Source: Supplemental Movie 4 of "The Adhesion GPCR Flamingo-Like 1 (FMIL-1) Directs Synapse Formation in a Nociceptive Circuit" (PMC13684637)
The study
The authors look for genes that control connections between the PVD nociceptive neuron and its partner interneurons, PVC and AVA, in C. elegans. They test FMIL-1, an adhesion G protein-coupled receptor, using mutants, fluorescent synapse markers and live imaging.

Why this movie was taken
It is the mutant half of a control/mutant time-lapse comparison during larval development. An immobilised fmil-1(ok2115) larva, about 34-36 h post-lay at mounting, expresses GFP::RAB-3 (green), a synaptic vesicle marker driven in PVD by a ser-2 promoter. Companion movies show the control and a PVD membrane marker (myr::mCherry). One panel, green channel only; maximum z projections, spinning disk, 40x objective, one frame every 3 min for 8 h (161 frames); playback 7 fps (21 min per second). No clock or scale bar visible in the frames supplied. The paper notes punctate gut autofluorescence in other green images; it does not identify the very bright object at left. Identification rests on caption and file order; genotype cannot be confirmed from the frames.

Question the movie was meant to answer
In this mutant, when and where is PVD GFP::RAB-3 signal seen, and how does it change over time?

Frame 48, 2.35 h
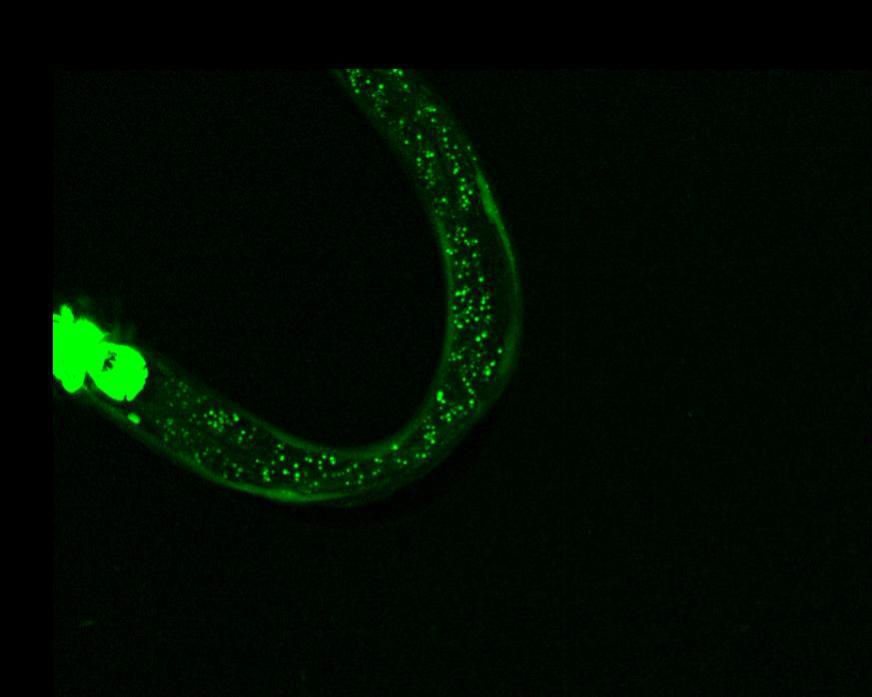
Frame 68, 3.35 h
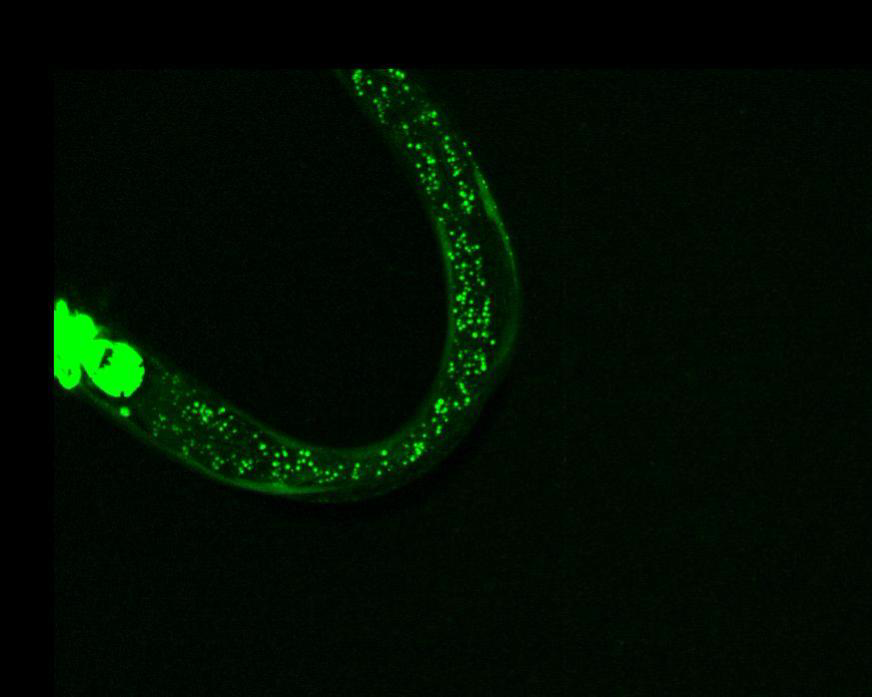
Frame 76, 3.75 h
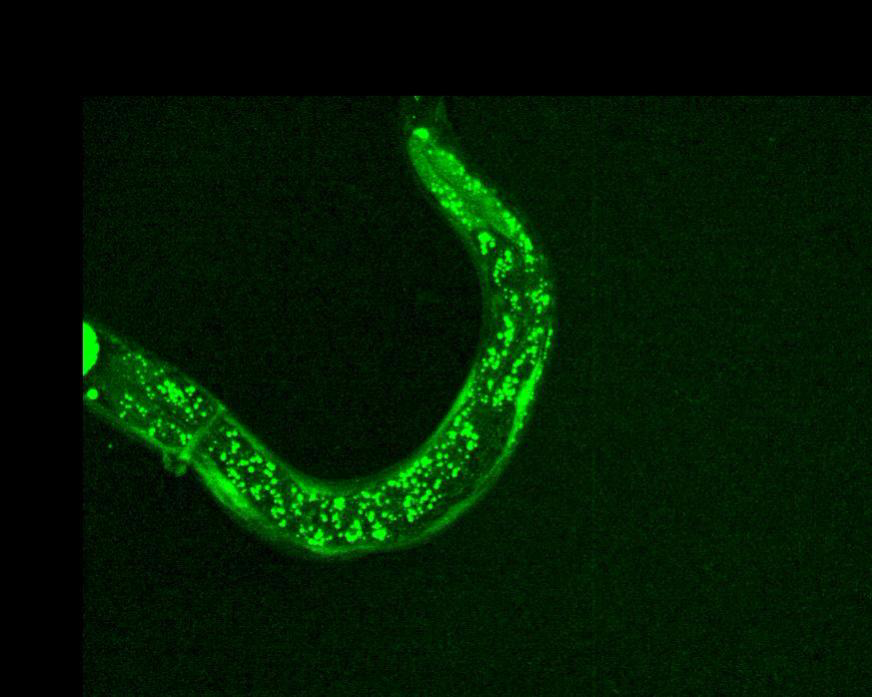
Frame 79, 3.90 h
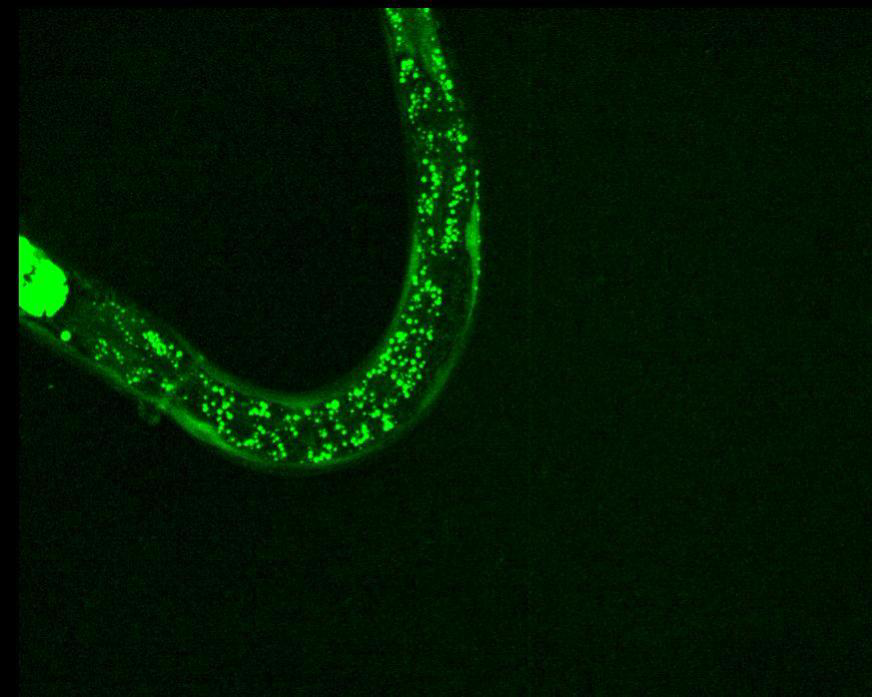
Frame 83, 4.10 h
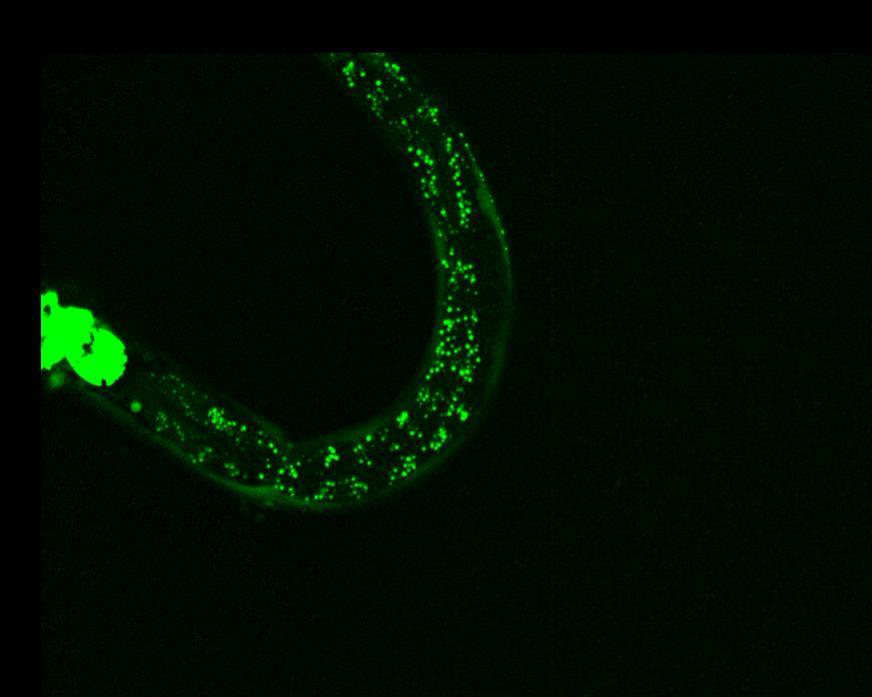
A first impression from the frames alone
Vesicle clusters fill an already extended PVD axon from the cord entry toward the tip. Two GFP::RAB-3 dots appear near the cord entry at about 2.0 h. By 3.35 h there are five or six, and by 3.7 h about seven, spreading headward. The companion membrane marker (earlier notes) shows an axon that does not lengthen after about 2.35 h. Axon growth and vesicle loading therefore look like separate steps here, with loading running from near to far. Inference: in this mutant the weak step may be vesicle delivery or capture along a finished axon, not outgrowth. Edge glow, display scaling or focus could hide earlier distal dots.

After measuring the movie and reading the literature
Vesicle dots fill an already long axon
In one mutant worm, synaptic-vesicle dots brighten along a stretch of nerve fibre that is not lengthening; the two dots nearest the cell body come first and the order beyond them is unclear, and one control worm also fills from near to far.

The main limit comes first. This is one mutant and one control animal; the paper's montage of such movies could not be opened, and whether the mutant dots follow a near-to-far order depends on the brightness threshold used.

PVD is a nociceptive neuron whose axon enters the ventral nerve cord and runs headward, making synapses. The first reader saw vesicle dots spread along a finished axon in fmil-1 and inferred a delivery or capture defect. I tested this with the mCherry movie of the same animal, which overlays the green one.

The core is real. Seven of seven dots lie on the axon late on, the two nearest the cord entry are seen first, and all seven brighten by 1.3 to 4.1-fold after correction for display gain. The tip holds at about 172-177 px from frame 39 to 75; before that its position is uncertain. So signal is added to a stretch of axon that is not lengthening.

The order is weaker. The near pair is detectable before the stated 2.0 h, one of them only just. At half brightness, five of seven dots rise together near frames 44-47 and distance has no significant effect. At two-thirds brightness there is a significant near-to-far trend (rho 0.86, p 0.01), mainly because the near pair and s=65 mature early and the rest finish late. The display gain triples and the edge glow moves, but gut sharpness is steady, so my idea of a focus jump failed. Injected full-strength dots were visible at three outer sites and weak at two.

The control has steadier gain. Its dots at s=16-26 are established by frames 19-22, and those at s=57-106 reach half brightness at frames 37-43 behind a tip already near 121. Half-strength injected dots would have been seen. Against this, the trend over all nine control dots is not significant; it becomes so only without two irregular dots. Near-first appearance is therefore seen in both animals, which gives no ground for calling it a mutant effect.

Cause is untested: no vesicle movement or active zone was imaged. Supplemental Figure 2B reports more unpaired PVD puncta in fmil-1, which does not fit a simple shortage of delivered vesicles. The paper already separates normal outgrowth from reduced RAB-3 accumulation. The nearest outside paper opened shows vesicle proteins trapped on existing axons in culture. What is left as new is a tentative position-resolved order in two animals. Observation partly confirmed; mutant-specific reading not supported; modest interest.

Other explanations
1. Mutant-specific delivery or capture defect with a near-to-far loading wave (first reader), about 8%. For: near pair first; static tip; significant trend at 67% of final brightness. Against: the control also has near dots first. Supplemental Fig. 2B shows more unpaired PVD RAB-3 puncta in fmil-1 than control (p=0.0015), which does not fit a simple lack of delivered vesicles. The needed tests (vesicle tracking, active-zone marker, several animals) cannot be run on these movies.

2. Purely optical unmasking, about 12%. For: gain triples, glow/gut falls from 0.95 to 0.58, faint early maxima exist at some outer sites. Against: injected full-strength dots were visible at three outer sites; 1.3 to 4.1-fold rises persist after normalisation and gut sharpness is flat.

3. Dots follow the advancing tip, about 10%. For: in the control the tip and the dots extend later, and the mutant tip before frame 39 is uncertain. Against: no tip advance in the mutant from frame 39 to 75; control dots at s=57-106 rise behind a tip already near 121.

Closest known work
PMC13684637 (source, opened in parts): same experiment; slower, lower RAB-3 accumulation with normal outgrowth in fmil-1. Left as new: only the position-resolved order in one animal of each genotype.

PMC4049477 (opened at search terms) is the nearest outside paper: in cultured cortical neurons, vesicle protein rises over about ten hours where an axon touches neuroligin-expressing cells, and vesicles are trapped as they pass rather than attracted. Same: loading of an axon already present. Different: culture, induced contacts, no near-to-far order in the passages read.

PMC12871302 (opened at search terms): KIF1A variants and synaptic vesicle precursor trafficking in human neurons. Same: delivery as a limit. Different: cell type and gene.

PMC11001580 (abstract only): without liprin-alpha, contacts form but vesicles do not accumulate.

PMC4925697 (opened): no match for the terms tried. No paper returned by the searches was seen to report PVD loading order.

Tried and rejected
- Focus change as the cause of the frame 47-50 step: not supported, gut sharpness flat.
- Near-simultaneous outer dots as a firm result: weakened, because at 67% of final brightness their last-below frames spread from 47 to 74.
- Display gain as the whole cause: rejected, all 7 dots rise under gut, background and local-glow normalisation.
- Full masking by glow: not enough at s=65, 124 and 141; open for s=92 and 110 and for dimmer dots.
- First tip detector (117-188 px): unstable, replaced.
- Frames 33, 37, 38, 48, 49 and 75 dropped for poor alignment.
- Control dots s=2 (path end) and s=42 (fading, then back) break the order; results with and without them are given.
- Control injection was done on the one-dimensional profile, mutant injection in the image.
- Mutant frames 76-161 not scored because of movement and re-scaling.

